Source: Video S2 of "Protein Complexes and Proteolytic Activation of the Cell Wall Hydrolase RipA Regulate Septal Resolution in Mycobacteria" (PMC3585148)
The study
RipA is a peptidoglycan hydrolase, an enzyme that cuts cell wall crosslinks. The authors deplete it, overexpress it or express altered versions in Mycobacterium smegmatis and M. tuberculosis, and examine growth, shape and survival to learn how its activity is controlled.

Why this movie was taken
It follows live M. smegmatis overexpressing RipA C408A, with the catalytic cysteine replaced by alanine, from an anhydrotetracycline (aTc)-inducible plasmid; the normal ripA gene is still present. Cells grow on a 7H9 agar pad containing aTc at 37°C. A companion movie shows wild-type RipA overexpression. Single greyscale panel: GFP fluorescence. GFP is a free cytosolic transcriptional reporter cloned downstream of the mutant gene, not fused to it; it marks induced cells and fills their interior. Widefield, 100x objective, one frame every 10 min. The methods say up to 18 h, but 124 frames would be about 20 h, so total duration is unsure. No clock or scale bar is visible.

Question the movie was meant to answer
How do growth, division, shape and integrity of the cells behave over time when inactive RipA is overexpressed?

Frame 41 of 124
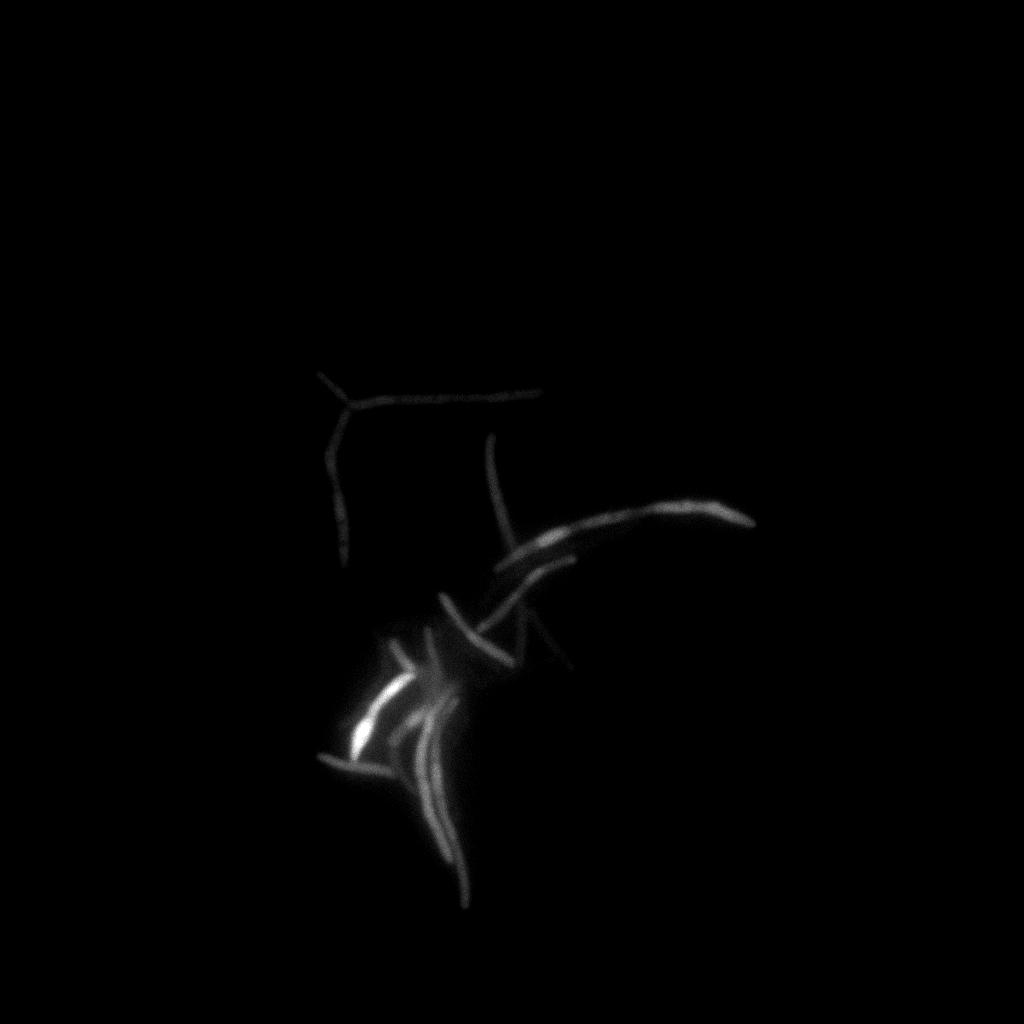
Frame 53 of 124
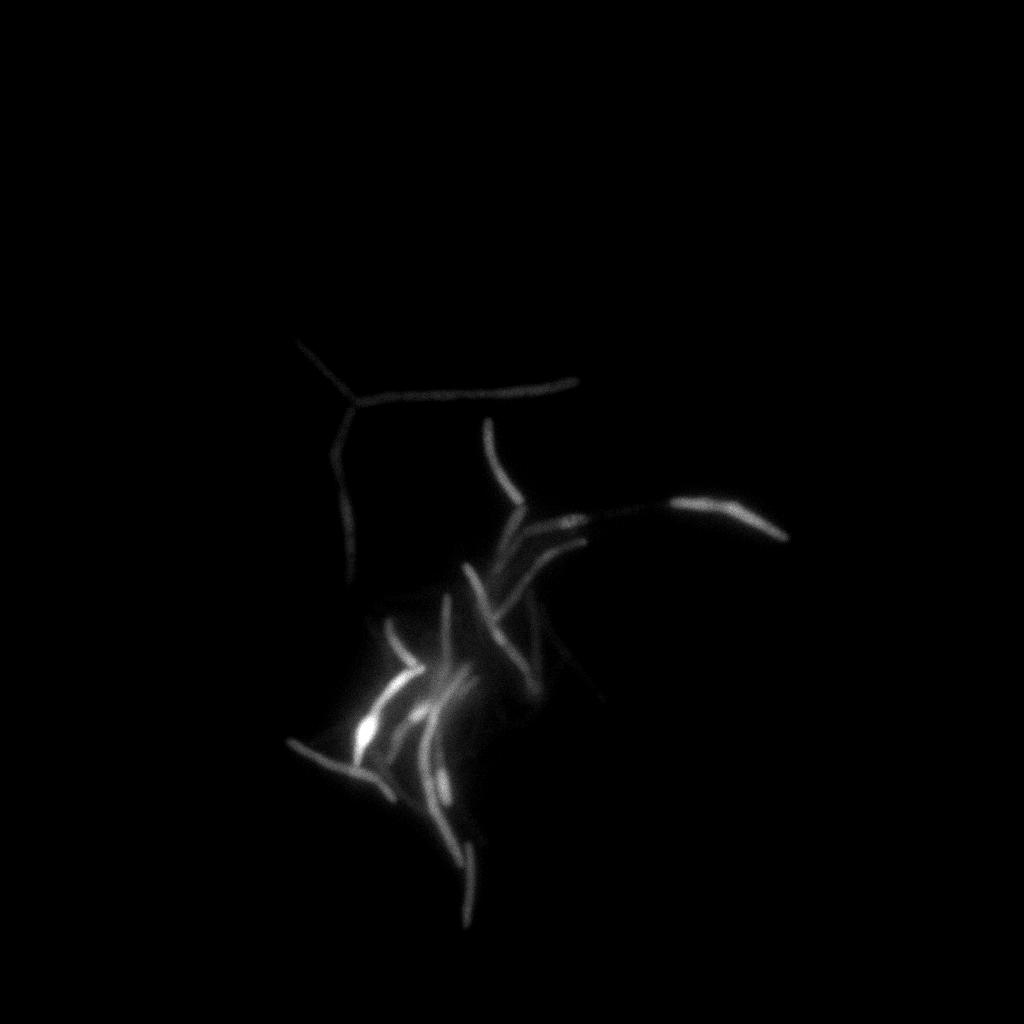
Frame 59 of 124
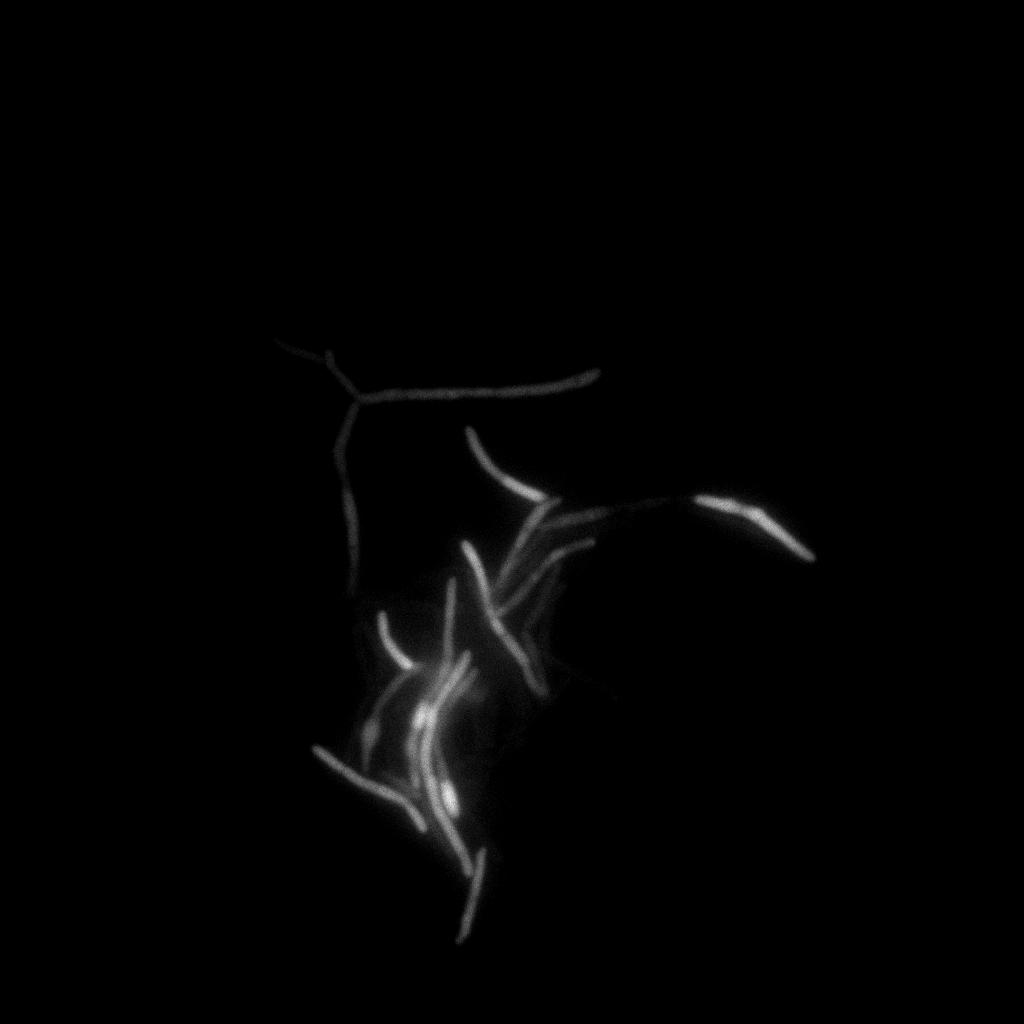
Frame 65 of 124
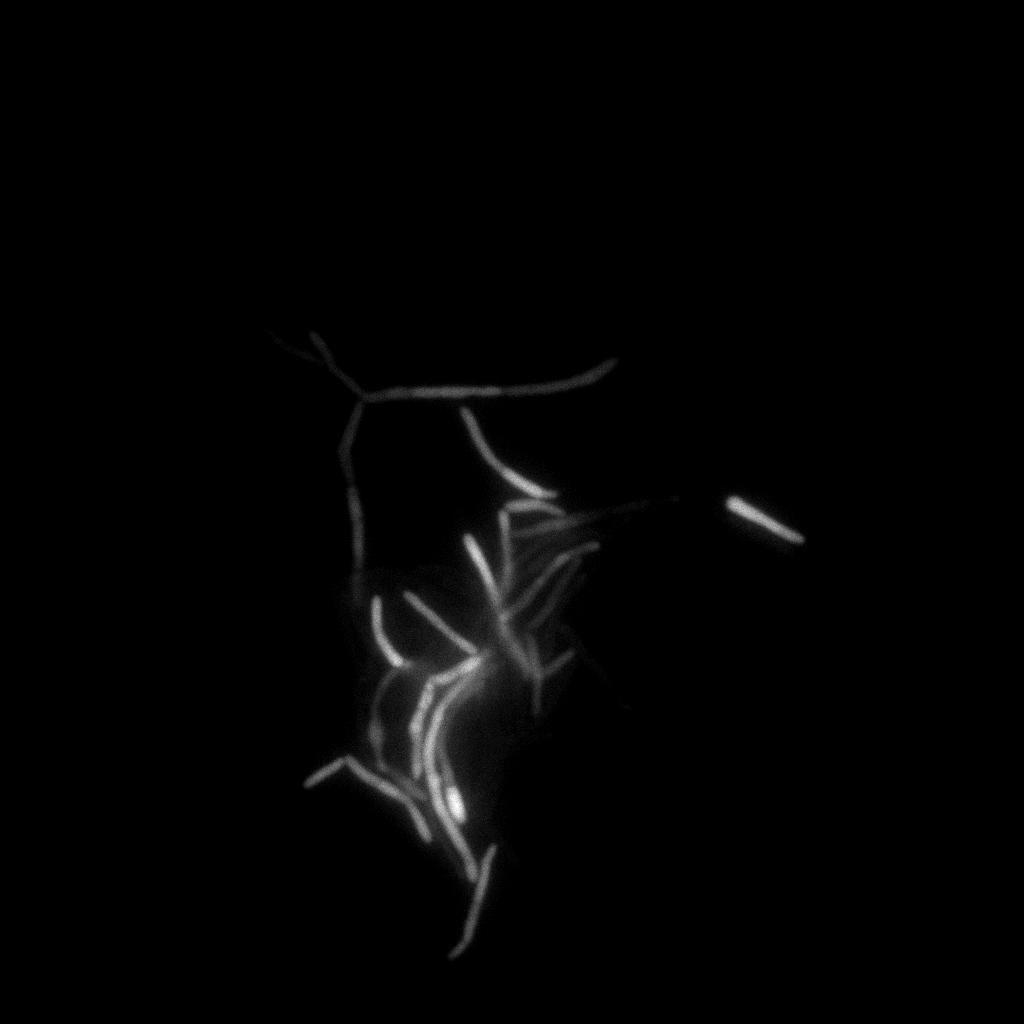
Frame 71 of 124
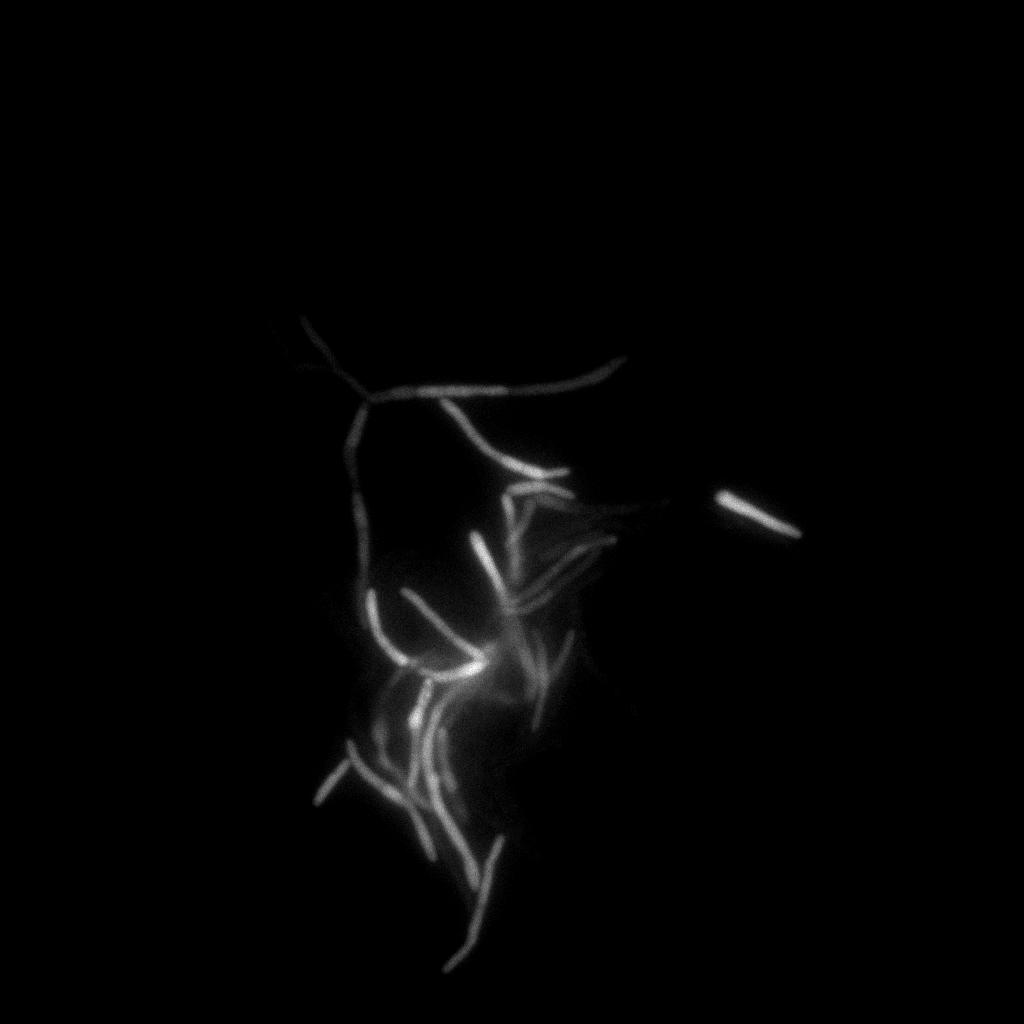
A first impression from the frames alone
One lineage fails compartment by compartment, outward along the chain. Seen: the middle stretch dims at about frame 41 and becomes a thread. The adjacent patch brightens, then dims by frames 53-57. The inner half of the bright outer end vanishes between frames 64 and 65. The last survivor's inner bulb partly empties between frames 102 and 106. After the middle stretch goes, the outward order is middle, inner half, survivor's bulb. Established: compartments sealed by septa should lyse independently. Inference: losing one compartment may leave its neighbour's septum loaded by turgor on one side only, so failure passes along the chain with long delays. Shared inheritance of high expression or wall defects is the main alternative. The notes treat these as separate sporadic losses.

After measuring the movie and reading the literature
Chained bacteria empty piecemeal, with no clear domino
In one chain of bacteria making an inactive wall-cutting enzyme, separate compartments suddenly lost fluorescence one after another, but with so few events it cannot be shown that one loss triggered the next.

The test that would decide this, comparing failure rates with and without an emptied neighbour, could not be run: there is one movie, few events, and later frames are crowded. What follows is about this one chain and 8 losses scored by eye.

The chain does empty piece by piece. All 4 losses named by the first reader are step-like and local. The middle falls to 39% at 40-41 and drains to a thread by about 47. The inner patch halves at 48-49. The inner half of the outer piece vanishes at 64-65. The survivor's inner bulb halves at 102-103 while its body and the colony hold steady. These are not lamp, bleaching or frame artefacts.

The outward direction is not confirmed. The adjoining lower chain had lost a bulged piece at 24-25, and the first to follow the middle was the patch on the inner side.

Does one loss trigger the next? The patch brightened before its neighbour failed. The bulb widened about 0.22 px per frame before the loss at 65 and 0.11 after. The outer piece gained GFP faster from about 36-41, best fit before the loss, and a distant arm also extended faster. Of 7 end-on exposures, 3 failed and 4 kept GFP, two of them for longer than any wait in the cascade. Four of 8 losses had no visibly emptied neighbour. A bulge or bright swelling preceded 6 of 8, but bulges that never emptied were not counted.

Some results go the other way. Three failures in 7 exposures is not few, and the unexposed rate is unknown. At 65 the narrower, dimmer half failed, though with no ghost left it may have moved out of focus. The left cell's remnant remains visible at 124 and looks no dimmer than at 62, so it may have leaked rather than died, which weakens its surviving neighbour as a counterexample.

The simplest account is sporadic emptying in a highly induced chain, mostly at bulged sites; lysis and independence are inferred. The source paper already reports bulging cells within C408A chains that lyse, and its Video S2 caption points to localised GFP loss within the chain. Figure 1D shows another such event in this field. Only the order in this lineage is unreported in what I read, and it is too weakly supported to count as a finding. Video S1 has no comparable chain.

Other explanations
A. Contact or one-sided turgor loading (about 15%). For: 3 of 7 identified end-on exposures failed, which is not a low fraction, and the rate in unexposed compartments was not measured; at 65 the inner half failed although the outer half was wider and brighter (17.3 v 15.8 px; 144 v 128); bulb swelling did continue after 65. Against: the patch brightened before its neighbour failed; bulb width grew about 0.22 px/frame before the loss at 65 (13.7 at f48 to 17.3 at f64) and about 0.11 after (16.4 at f65 to 20.2 at f101), so exposure did not speed it; 4 of 7 exposures kept GFP, two of them for longer than any wait in the cascade. The remaining outward order is two choices of inner over outer neighbour (65, 103), 1/4 by chance (inference).
B. Loss of a neighbour speeds growth of the outer piece (about 5%). For: GFP gain rose from 0.003/frame (f26-40) to 0.037/frame (f41-63). Against: best breakpoint f36-39, before the loss, though f40-41 fit only slightly worse; an unrelated upper-left arm's tip also sped up from about 1.3 to 3 px/frame.
C. Piece snapped out of focus or drifted away (about 15% for 64->65 and 24->25, which left 0% and 4%; low for 41, 49 and 103, which left partly filled remnants in place). Against: the survivor barely moved and a small fragment stayed at the old inner end. Fluorescence alone cannot settle it; if true of 65, one of the three contact failures disappears.
D. Bleaching, lamp or display change: rejected, as adjacent compartments and colony did not change at 103.

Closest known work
Nearest: PMC3585148 (source, opened): same movie, bulging then lysis of specific cells within chains. What is left as new is only the timed order in one lineage, which is not established as a pattern.
PMC2262848 (passages opened): RipA depletion in M. smegmatis gives septated branched chains with occasional pinched or partly degraded wall patches, possibly lysing; the passages read give micrographs, no timing by compartment.
PMC8372035 (listing only, not opened): single-cell beta-lactam lysis, turgor and shape.
PMC6760813 (listing only): S. aureus clpX aberrant septa and lysis.
PMC6628586 (listing only): review of mycobacterial NlpC/P60 endopeptidases.
The searches, limited to titles and abstracts, returned no paper on lysis passing along a mycobacterial chain.

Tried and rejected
Post-loss swelling or growth as a sign of a trigger: patch began before the loss, bulb swelling slowed after it, tip extension also sped up in an unrelated arm. Automatic loss detection also flags moving and snapping cells, so it was not used as a rate; 8 losses were judged by eye. One script failed and was rerun. In a check the cell length drops at f112 and f124 because the threshold split the cell; ignored. The outer-piece boundary was defined differently before and after f41, so its length rates are not used. Not run: contact rate comparison, lineage tracing, count of bulges that never emptied.

